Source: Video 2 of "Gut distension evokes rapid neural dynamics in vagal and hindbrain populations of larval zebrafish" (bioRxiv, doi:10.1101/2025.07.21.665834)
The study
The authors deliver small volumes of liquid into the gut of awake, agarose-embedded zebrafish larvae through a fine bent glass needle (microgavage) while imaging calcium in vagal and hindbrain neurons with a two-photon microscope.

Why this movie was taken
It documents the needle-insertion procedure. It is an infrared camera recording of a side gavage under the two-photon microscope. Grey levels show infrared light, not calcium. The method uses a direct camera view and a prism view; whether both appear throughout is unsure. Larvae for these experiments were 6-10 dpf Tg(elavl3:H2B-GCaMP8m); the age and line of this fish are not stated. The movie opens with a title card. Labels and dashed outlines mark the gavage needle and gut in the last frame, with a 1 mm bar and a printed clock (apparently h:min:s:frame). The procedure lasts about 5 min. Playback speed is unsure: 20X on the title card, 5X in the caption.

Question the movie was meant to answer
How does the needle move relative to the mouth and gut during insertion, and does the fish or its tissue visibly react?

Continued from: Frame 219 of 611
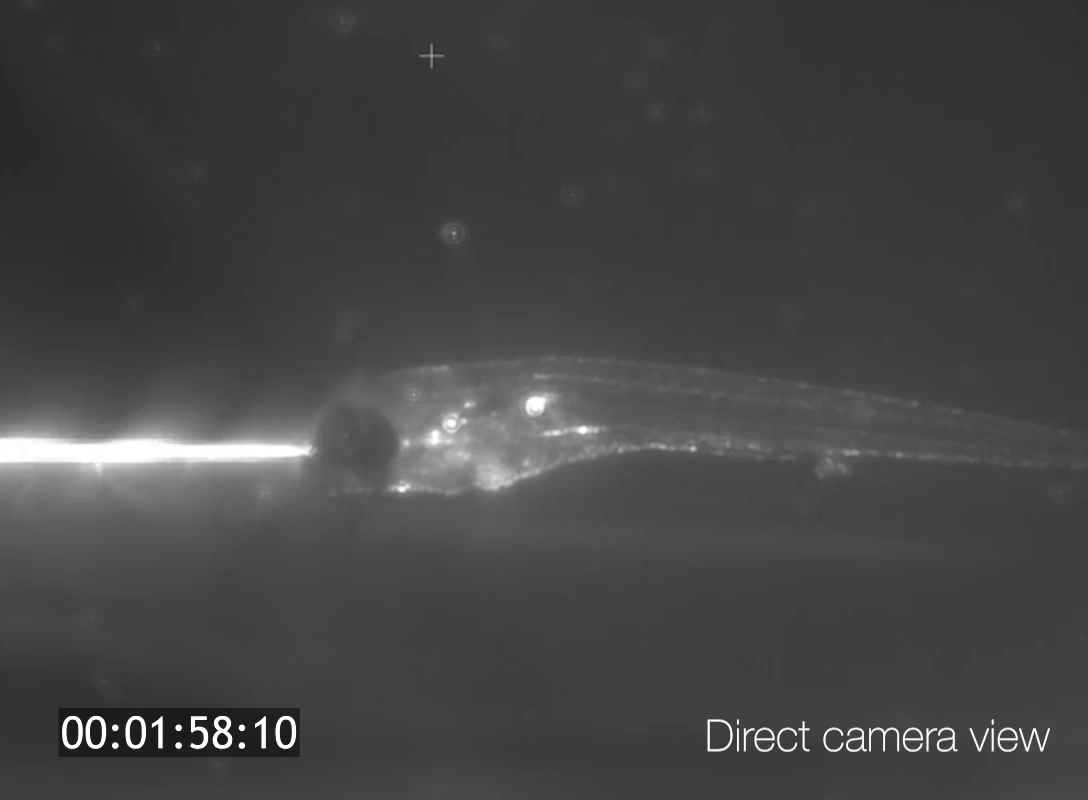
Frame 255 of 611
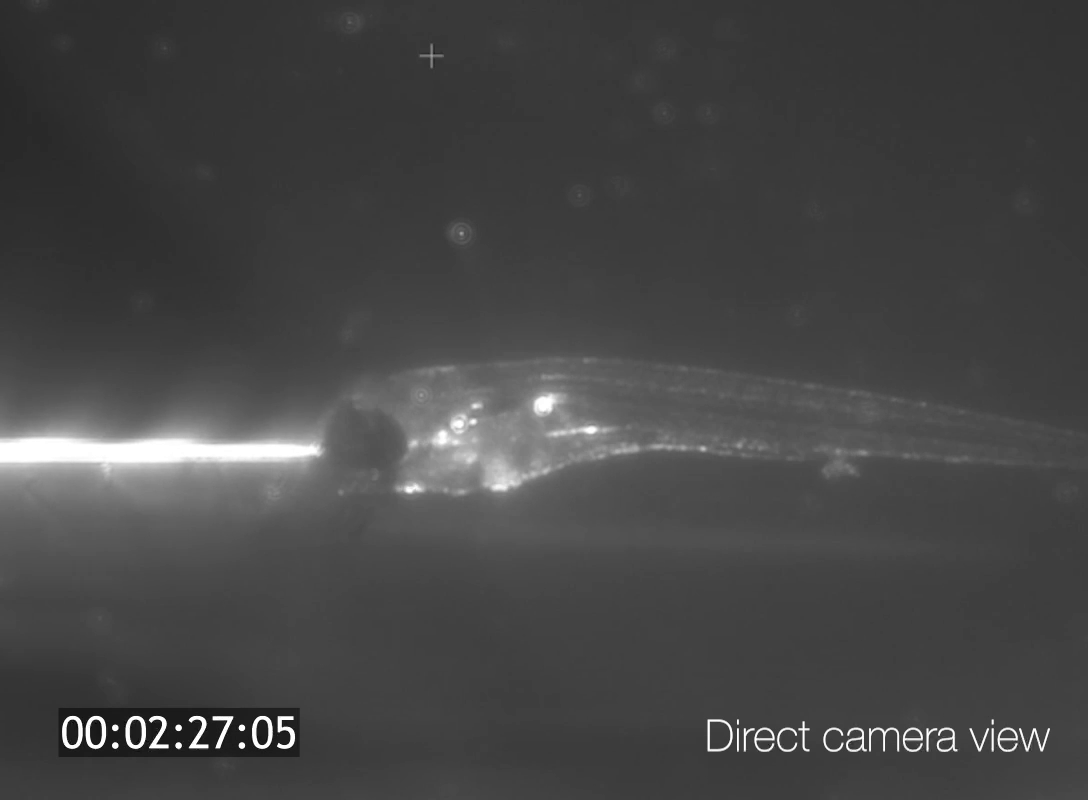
The larva stays quiet, and the needle may be creeping further into its mouth behind the screen of the eye. The early shift of needle, fish and surrounding particles, all by about the same amount, moves the mount or view rather than the animal. After it, the swim bladder, belly and trunk hold still to 2:27, with no tailward push on the gut.

Glare hides the marks on the shaft. However, the glow pattern just above it slides headward by about a fifth of an eye's width, roughly 0.05 mm, from about 2:14. Slow feeding would do this, although a small tilt of the glass could look similar. The shaft still disappears at the front of the eye, and nothing emerges behind it, so the tip probably remains within the mouth or front pharynx.

Between about 2:12 and 2:17 a small bright point, probably pigment, lights up below the eye near the lower jaw and persists, fainter by the end, without changing place. That is more likely a reflection altered by the needle than a jaw stroke or an eye movement.

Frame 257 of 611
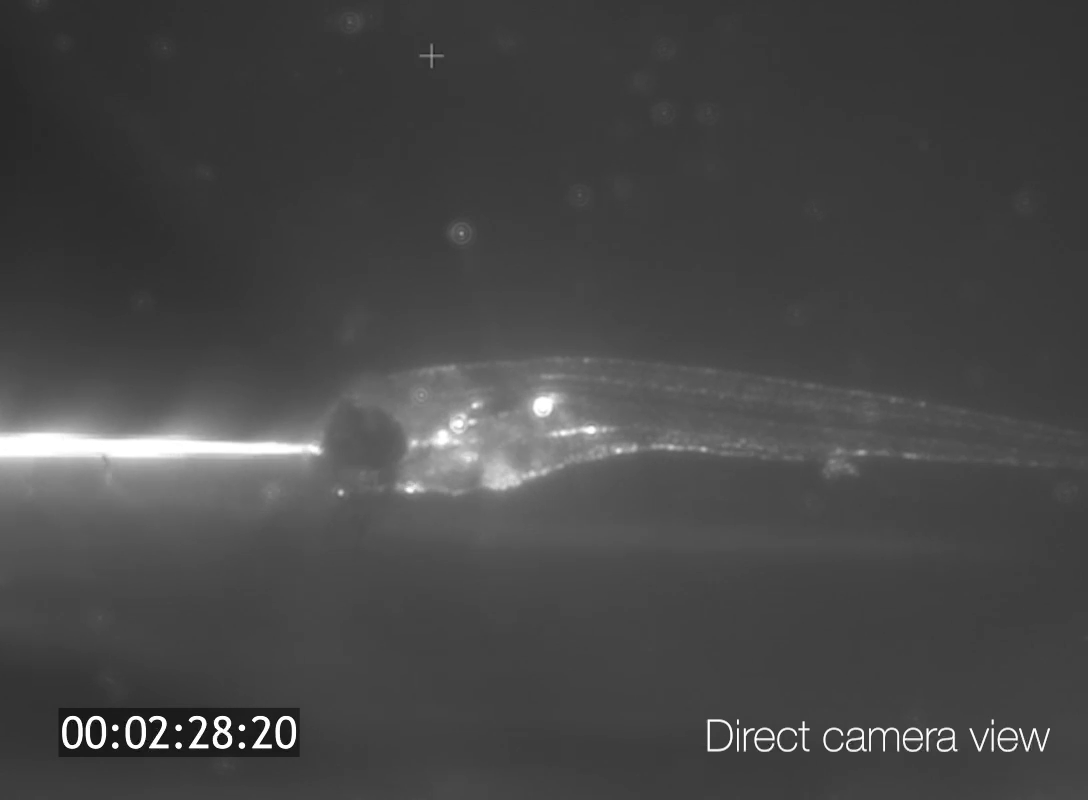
The larva stays still, and nothing new can be seen of the needle inside it. Over about a second and a half, the shaft still passes out of sight at the front of the eye and no glass shows behind it. The swim bladder, belly outline and trunk hold position, so neither the pharynx nor the gut shows any sign of being pushed.

The needle's glare narrows where it meets the snout, as a slight tilt or a change in lighting or focus could produce. That alters how much light reaches the head without showing any advance. The bright point near the lower jaw, which had been fading, brightens again in exactly the same place, while the eye outline is essentially unchanged. A gulp or ventilating stroke should displace the jaw, so this fluctuation is more likely a reflective pigment cell catching the light differently, although a very small or fast stroke could be missed.

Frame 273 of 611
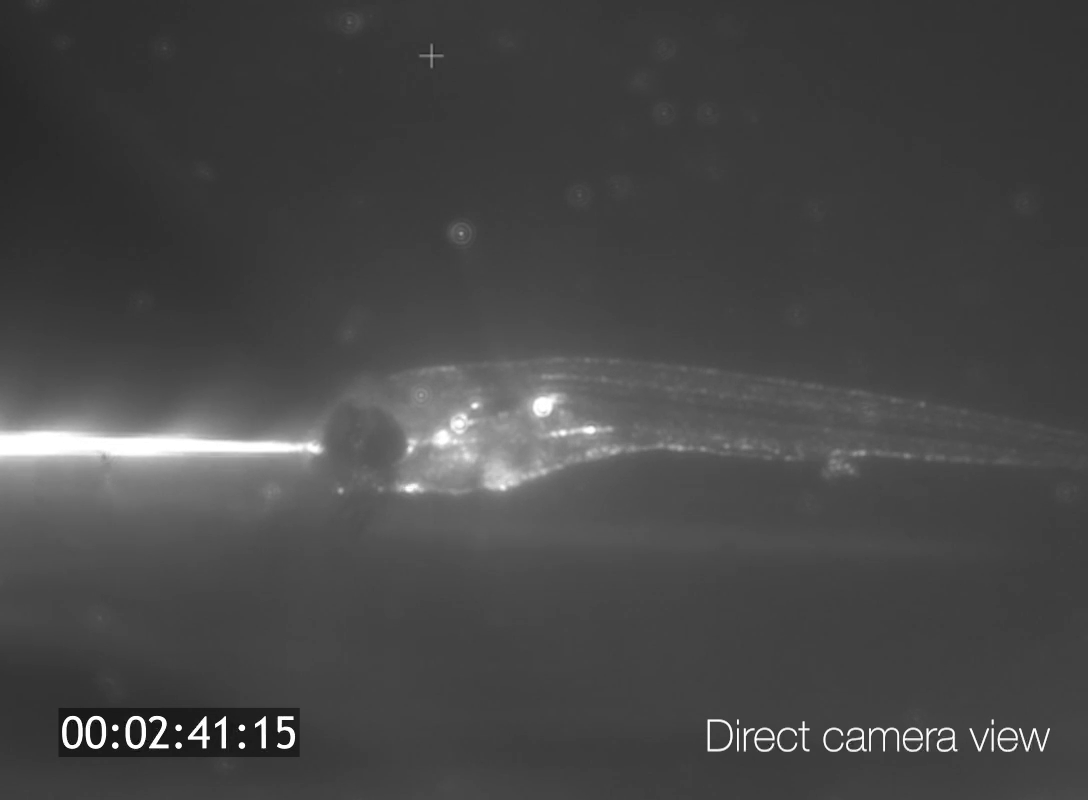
The needle's tip is probably just beginning to come out from behind the eye, while the larva's body stays quiet. From about 2:38 a small bright spot brightens and stretches downward immediately behind the eye, at the level of the shaft outside. If this is glass, the tip has passed beneath the eye and lies in the pharynx. It is so small and so close to reflective tissue that a changed reflection cannot be excluded.

Small bright spots appear within the eye at about the same time and height. Light scattered from glass passing behind the eye, or reflective iris cells caught by that light, would explain them as well as a small rotation of the eye. From other work, awake larvae make spontaneous eye movements even when restrained, so they are not evidence of a reaction to touch.

The outer shaft tilts slightly. The belly, swim bladder and trunk keep their places, so the gut is probably still undisturbed. Points along the lower jaw brighten and fade without clear displacement, giving no firm sign of gulping.

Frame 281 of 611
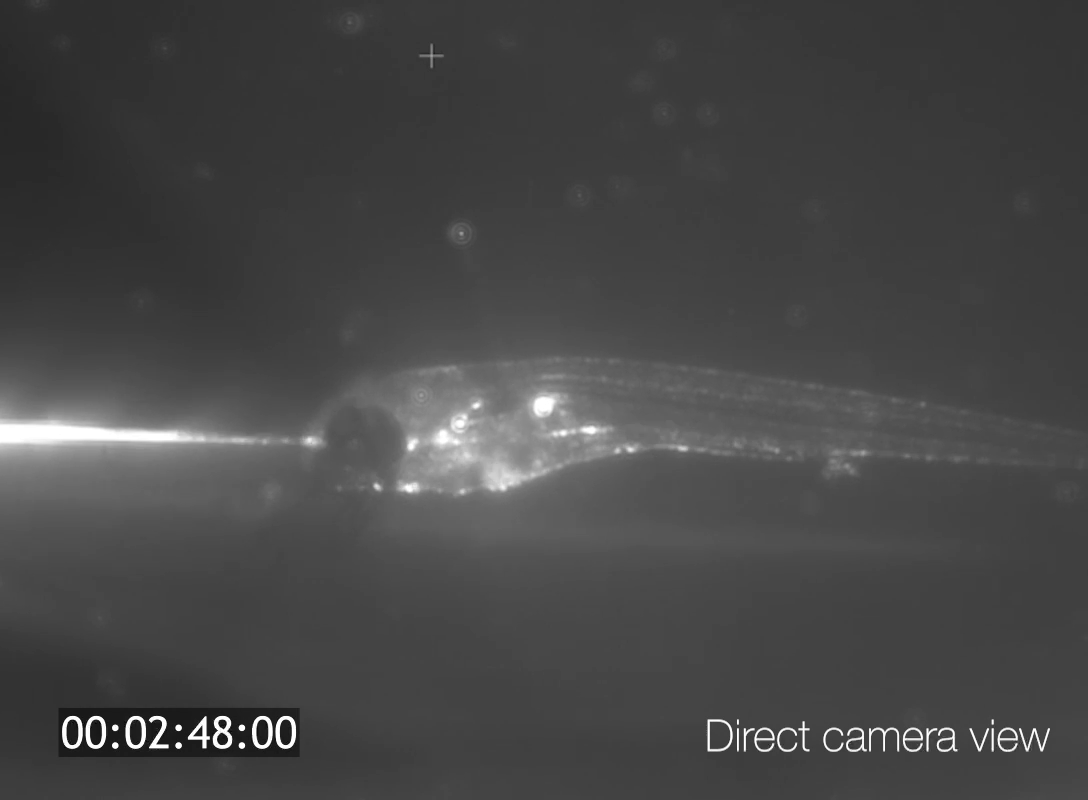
The needle now shows clearly behind the larva's eye, so its tip is in the pharynx. The spot at the rear edge of the eye swells and becomes saturated between about 2:44 and 2:48, in line with the shaft outside. The outer part of the needle rises by roughly a tenth of the eye's height, and as its glare clears, fine marks on the shaft become visible, sliding slightly toward the head. Together these favour advancing glass over reflective tissue, although the lifted shaft could also be sending more light inside.

The eye does not follow the lifting shaft, so the glass bends or pivots between the lips without dragging the head. The swim bladder, belly and trunk also hold position, suggesting that the tissue ahead is not yet being pushed.

As glare shrinks, the spots within the eye dim, while those along the lower jaw change brightness in place. Changing reflections explain this better than gulping or eye rotation. The exposed outer needle is a very fine shaft, consistent with a tool meant to pass the narrow oesophagus.

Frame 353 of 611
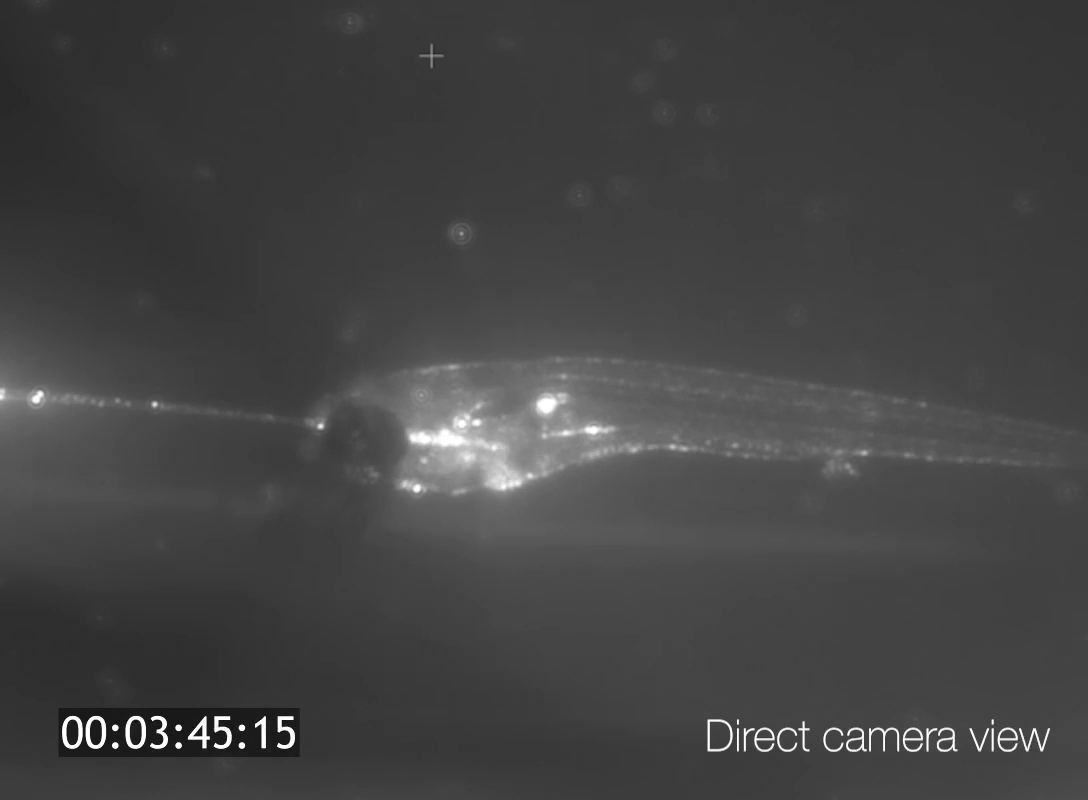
The needle is being fed steadily through the pharynx, and its tip has probably reached the oesophagus. Specks on the shaft slide toward the head throughout, by a little more than an eye's width (nearly 0.4 mm) from 2:48 to 3:45. The rate is about 8 µm/s until 3:27 and half that afterwards. The bright streak behind the eye lengthens by the same amount over the same time, in line with the outer shaft, so it is almost certainly the glass itself.

The tissue ahead gives way slightly. The swim bladder and nearby spots move tailward by about 12-15 µm, in step with the advance, and spots near the ear move somewhat less. The front of the head, the vent and the particles outside stay put. The glass therefore seems to drag or push the foregut and its neighbours a little, while most of its travel is sliding along the lumen. Changed reflections could add to the shift of bright spots, but several separate structures agree.

The streak ends ahead of the swim bladder, so arrival in the intestinal bulb is not shown. The rear trunk stays straight, with no struggle, although pharyngeal touch endings may well be firing.

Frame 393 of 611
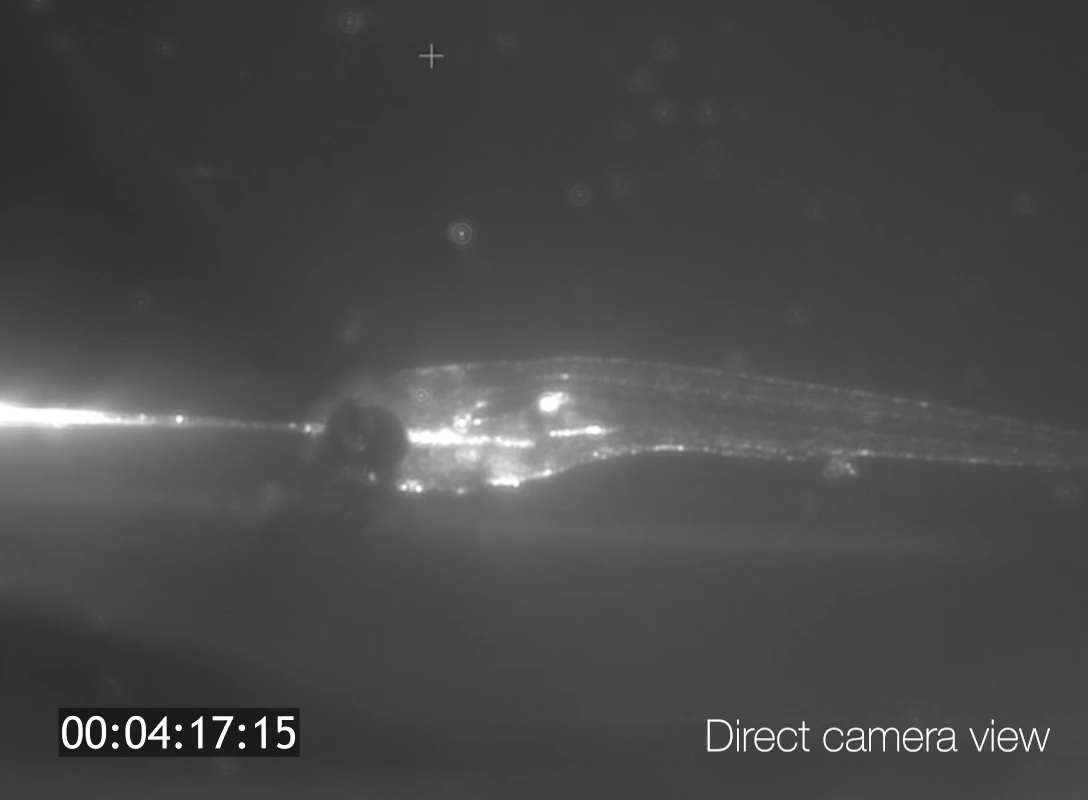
The needle works its way deeper in steps, and its tip has probably reached the rear of the oesophagus or the front of the intestinal bulb. The shaft gains roughly a third of an eye's width (0.1 mm) overall. It slips back twice, by about 15-20 µm near 3:52 and again near 4:04, each time advancing again within seconds. Such back-and-forth may help the glass past a tight or folded stretch, though the operator's reason is not shown. From about 4:10 the outer shaft is lowered toward the body axis, which probably reduces sideways pressure on the pharyngeal wall. The internal streak lengthens to match and ends just below the front of the swim bladder.

The swim bladder is carried a further 10-12 µm tailward, making about 25 µm since the glass emerged behind the eye. Tissue beneath it and along the front of the belly shifts by a similar amount. The vent and rear trunk do not move, so the foregut region is being slightly compressed against a fixed hindgut and body wall. There is no trunk bend or struggle. Pharyngeal and vagal stretch endings may be responding, but this view cannot report that.

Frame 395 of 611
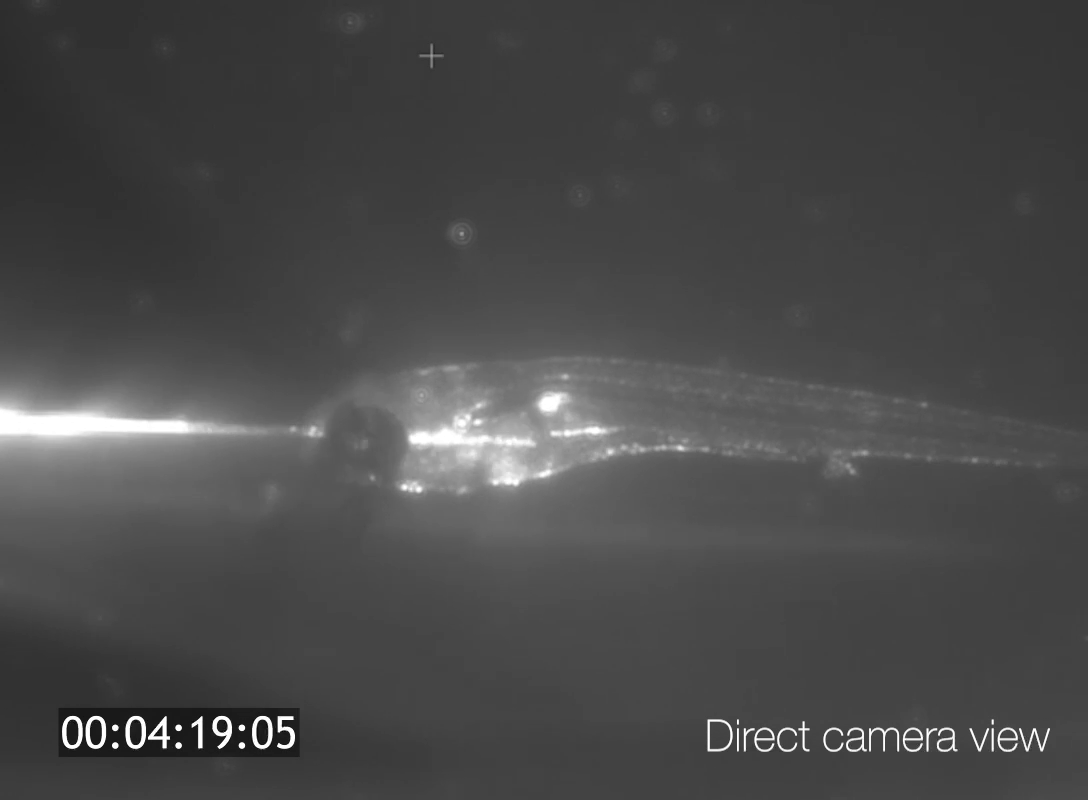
The larva stays quiet while the outer needle is lowered slightly, and the needle has probably not gone measurably deeper in these 1.7 s or so. The exposed shaft drops by a little under a tenth of the eye's height and lies closer to the axis of the mouth and oesophagus, while the eye keeps its place. The glass is therefore probably bending or pivoting at the mouth without dragging the head.

Glare spreads toward the head along the shaft by almost an eye's width, hiding the speck that tracked its advance. The streak behind the eye still ends below the front of the swim bladder, so this spread is reflection, not that much forward feeding. A tiny advance cannot be excluded.

The swim bladder, already pushed slightly tailward, moves no further, and the trunk stays straight. The lowering itself therefore neither adds to the load on the oesophagus and foregut nor visibly relieves it. Whether the tip has entered the intestinal bulb remains unresolved.

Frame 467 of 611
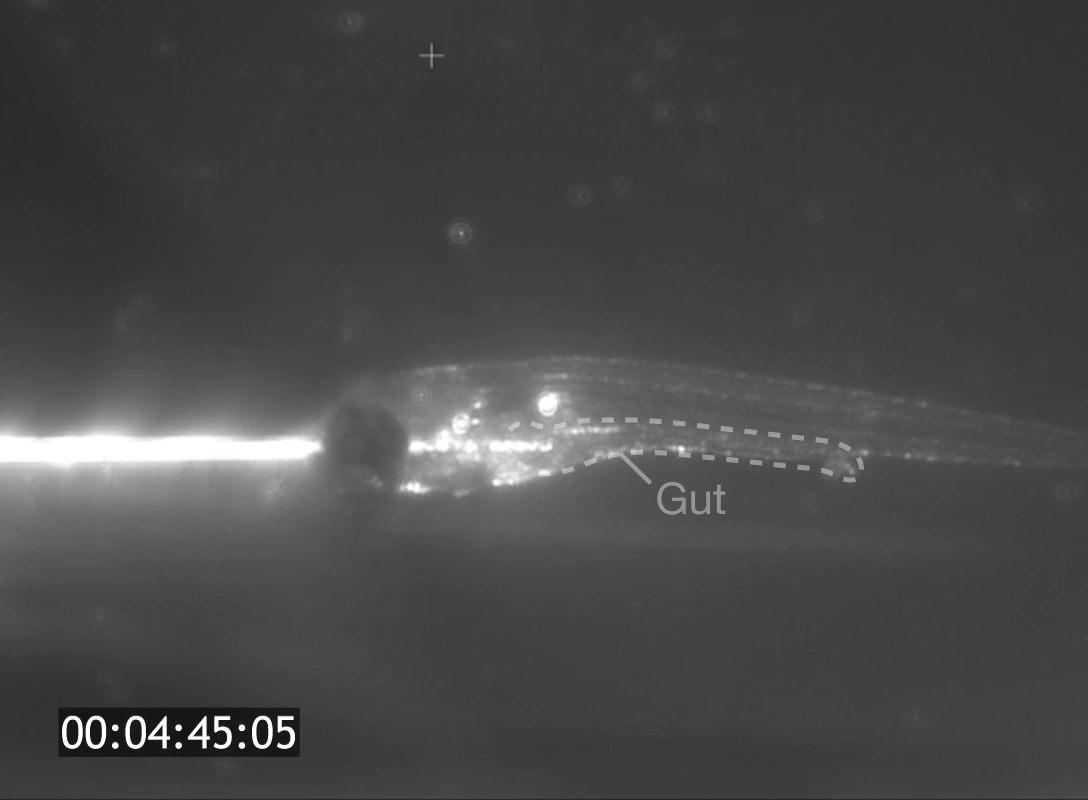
The needle has probably entered the front of the intestinal bulb, and the larva tolerates it without a visible struggle. The operator lowers the outer shaft until it lies level with the mouth and oesophagus, mostly by 4:28, with a small further drop by 4:38. In that last step the internal streak extends by about a fifth of an eye's width. It ends beneath the swim bladder, nearly half an eye's width inside the rounded front of the gut outline that is now fading in. Brighter reflection from the levelled glass could account for part of that gain.

As the shaft levels, spots near the ear and in the skin above the swim bladder drift back toward the head and slightly downward. The swim bladder keeps most of its tailward offset. The tissue seems to recoil partly once the glass lies along the gut's axis, though altered reflections could contribute. The rear trunk and the bright cluster at the gut's rear end, probably the vent, have not moved, so the hindgut was never pushed.

The clock stops at 4:45, so later stillness is a held image, not evidence of calm. No liquid delivery or gut distension is visible.

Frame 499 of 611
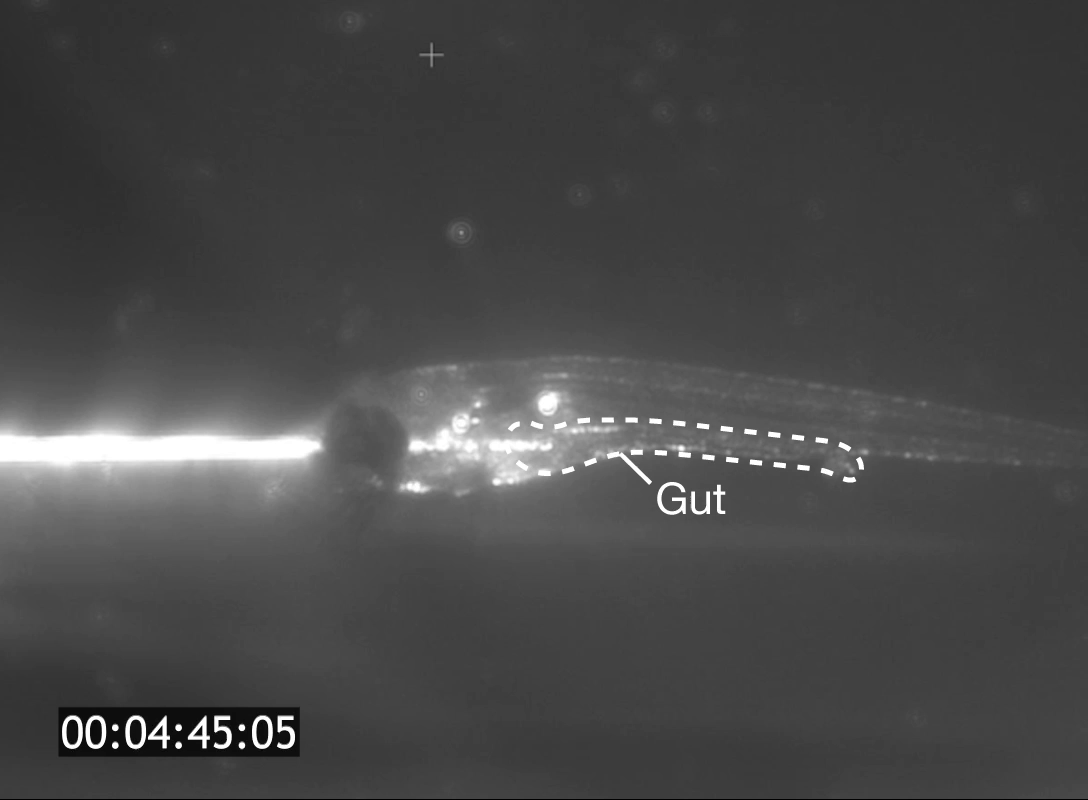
The larva's state cannot be followed further, because the clock stays at 4:45 and the tissue is one held image; only the gut outline has become fully visible. The unchanged eye, swim bladder and belly therefore say nothing more about tolerance, gut motility or a delayed reaction.

The clearer outline confirms where the needle probably ended up. The internal streak crosses the gut's rounded front and ends about half an eye's width inside, a little over a tenth of the way along the outlined gut. If the streak is glass, the tip has passed the oesophagus and lies in the front of the intestinal bulb, where liquid could reach enteroendocrine cells without being swallowed.

The outline is the authors' annotation on a side view, so it cannot prove that the tip is within the lumen rather than overlapping it. No injection or distension is shown.

